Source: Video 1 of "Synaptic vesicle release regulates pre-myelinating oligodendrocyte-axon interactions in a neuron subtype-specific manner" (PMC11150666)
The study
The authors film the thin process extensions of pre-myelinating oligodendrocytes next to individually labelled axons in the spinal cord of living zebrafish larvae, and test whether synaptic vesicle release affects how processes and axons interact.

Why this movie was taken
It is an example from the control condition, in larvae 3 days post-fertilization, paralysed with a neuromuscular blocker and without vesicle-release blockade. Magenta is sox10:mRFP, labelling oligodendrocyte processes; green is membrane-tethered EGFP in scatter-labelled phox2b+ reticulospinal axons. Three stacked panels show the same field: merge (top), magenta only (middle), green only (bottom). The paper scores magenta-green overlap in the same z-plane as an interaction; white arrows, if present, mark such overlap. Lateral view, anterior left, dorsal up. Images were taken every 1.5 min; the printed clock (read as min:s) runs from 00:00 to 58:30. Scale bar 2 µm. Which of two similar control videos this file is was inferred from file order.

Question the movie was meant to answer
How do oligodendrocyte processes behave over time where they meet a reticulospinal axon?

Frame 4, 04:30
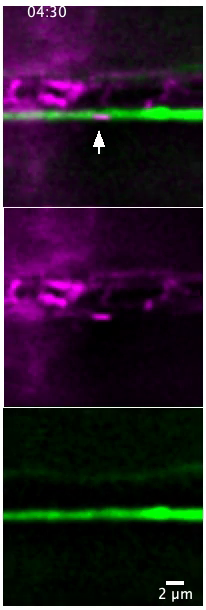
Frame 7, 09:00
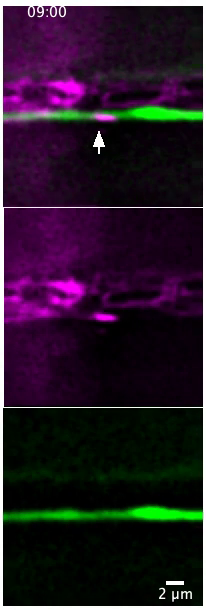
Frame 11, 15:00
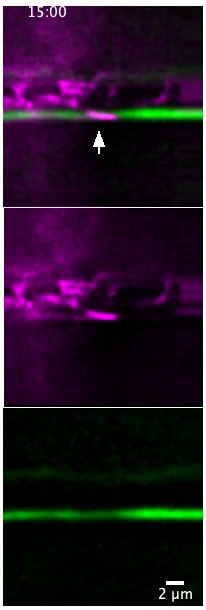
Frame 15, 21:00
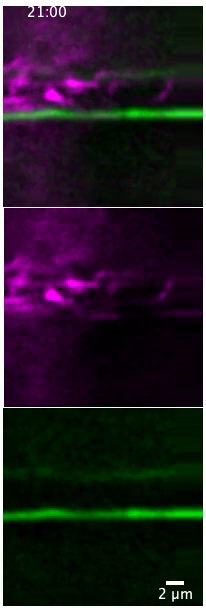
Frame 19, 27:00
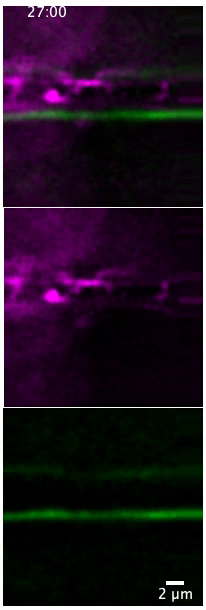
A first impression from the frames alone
Oligodendrocyte processes return to nearly the same axon segment, with briefer touches there in between. Seen: the first marked contact (04:30-19:30) and the second (52:30-57:00) occupy almost the same few micrometres of axon, with posterior limits agreeing to about 1 µm or better. The first lies on the ventral side and the second on the dorsal edge. Weaker events fall on or within about 2 µm of this stretch: a stalk at 34:30-36:00 and spots at 45:00, 48:00 and 51:00. Known: repeated ensheathment of the same axonal domain is described in zebrafish [PMC10198724]. Inference: an axonal cue may draw even short pre-sheath touches from different sides. Caution: the stretch sits at the posterior border of the diffuse anterior mRFP, so contacts further anterior may be hidden, and the nearby network may simply reach this point most easily.

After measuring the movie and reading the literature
Myelinating-cell processes touch one axon spot twice
A process of a myelin-forming cell touches a nerve fibre, lets go, and about half an hour later a process touches nearly the same two micrometres again; this is the everyday gain and loss of contact that the authors counted, and two touches in one film cannot show whether the fibre marks the spot.

Before myelinating, oligodendrocytes send thin processes that touch axons and withdraw. The first reader noticed two arrowed touches on nearly the same axon stretch, with lesser ones between, and suggested an axonal cue. The cue itself cannot be tested here: no marker, z-stack, vesicle-blocked movie or axonal landmark, and only two arrowed contacts on one axon.

The two touches are real: frames 4-14, with a remnant to 16, and frames 36-39. Their mean centroids differ by 0.26 µm and the site is clear in frames 17-23. The first lies slightly below the axon centre, the second slightly above, by 0.4-0.9 µm, only a few original pixels. Magenta landmarks stay within 0.3 µm, but axonal landmarks failed.

The in-between account is weaker. Spots at 48:00 and 51:00 lie at the site, the second running into the later contact; the 45:00 overlap is mainly 3 µm away; the stalk shows no resolved contact. An unarrowed signal 3-5 µm posterior was missed: frames 31-40, with a dip in the middle.

The closeness has a plain possible source. The authors score gain and loss in fixed 2 x 2 µm regions, the arrow never moves, and the caption offers this movie as contacts forming and retracting on an intervening segment. A window shown for its loss and regain will contain a return; that it was chosen so is inference.

I tested clustering. Seven to ten overlap events were no closer together than footprints placed at random or by process density, at any of three thresholds (P 0.68-0.95), and the arrowed pair alone would agree this closely by chance 12% of the time. Episode counts in the arrowed window match its neighbours' range. Against my reading, this window is occupied longest or nearly so, has the brightest overlaps, and at low thresholds changes 9-11 times in an hour, above the control mean of about five per 90 min though within the plotted spread. With so few events, this does not exclude a cue.

Video 2, the one other movie, shows on-off contact under a fixed arrow, at a varicosity. Vesicle puncta are rare on intervening segments and vesicle block leaves contacts there unchanged, which speaks against a vesicle-release cue only. Repeated ensheathment of one domain is known in zebrafish (PMC10198724). Ordinary turnover is about 70% likely; what remains new is a 0.26 µm agreement between two touches.

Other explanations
1. The same resident process, persisting nearby or out of plane, re-enters: about 15%. For: faint strands join network and site in frames 14-16 and 35-40. Against: no signal at the site in frames 17-23; identity cannot be followed.

2. Local axonal cue or adhesive patch draws processes back: about 12%. For: mean centroids 0.26 µm apart, longest occupancy at this site; the paper finds preference for varicosities and vesicle-rich segments. Against: events do not cluster beyond chance; the authors class this as an intervening segment, where vesicle puncta are rare and vesicle block changes neither duration nor turnover. These last two speak only against a vesicle-release cue.

3. Projection, registration or haze artefact: about 3%. Against: focal spots far above haze, magenta landmarks stable to 3 px. For: axonal registration failed and haze hides anterior contacts.

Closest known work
Nearest: PMC11150666 (source, opened): same movie; gain and loss in a fixed 2 µm segment is its measured quantity.

Nearest elsewhere: PMC10198724 (opened in passages): zebrafish oligodendrocytes ensheathe the same axonal domain 2-3 times on average; 72% of 25 domains more than once; similar under tricaine and pancuronium. Same: return to one domain. Differs: ensheathments of about 2 µm or longer by one identified cell, not brief touches of unknown origin.

Left as new: only that two brief touches in one movie agree within 0.26 µm in the image and sit at slightly different heights on the axon.

PMC8445327 (opened in passages): vesicle fusion hotspots at heminodes after sheaths form. PMC7523326 (opened in passages, a check, same lab): processes sample axons; no site recurrence in the passages read. PMC6739339 and PMC4532789: not opened, abstracts only.

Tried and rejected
Stalk tracking by brightest pixel failed (pinned to the window edge); cross-correlation used instead. Axonal registration failed. The first smear-edge estimate missed visible replicated columns and was replaced. A point-event null ignored contact length; it was replaced by footprint placement, uniform and density-weighted, which found no clustering. The closest-pair statistic in a check varied with threshold (P 0.13-0.99) because faint fragments split or merge, and carries no weight. Earlier statement that four changes an hour is typical rested on arrows alone: thresholded signal gives 4-11. Pixel overlap in Video 2 depends on thresholds; the authors' arrows were used for its on-off count.

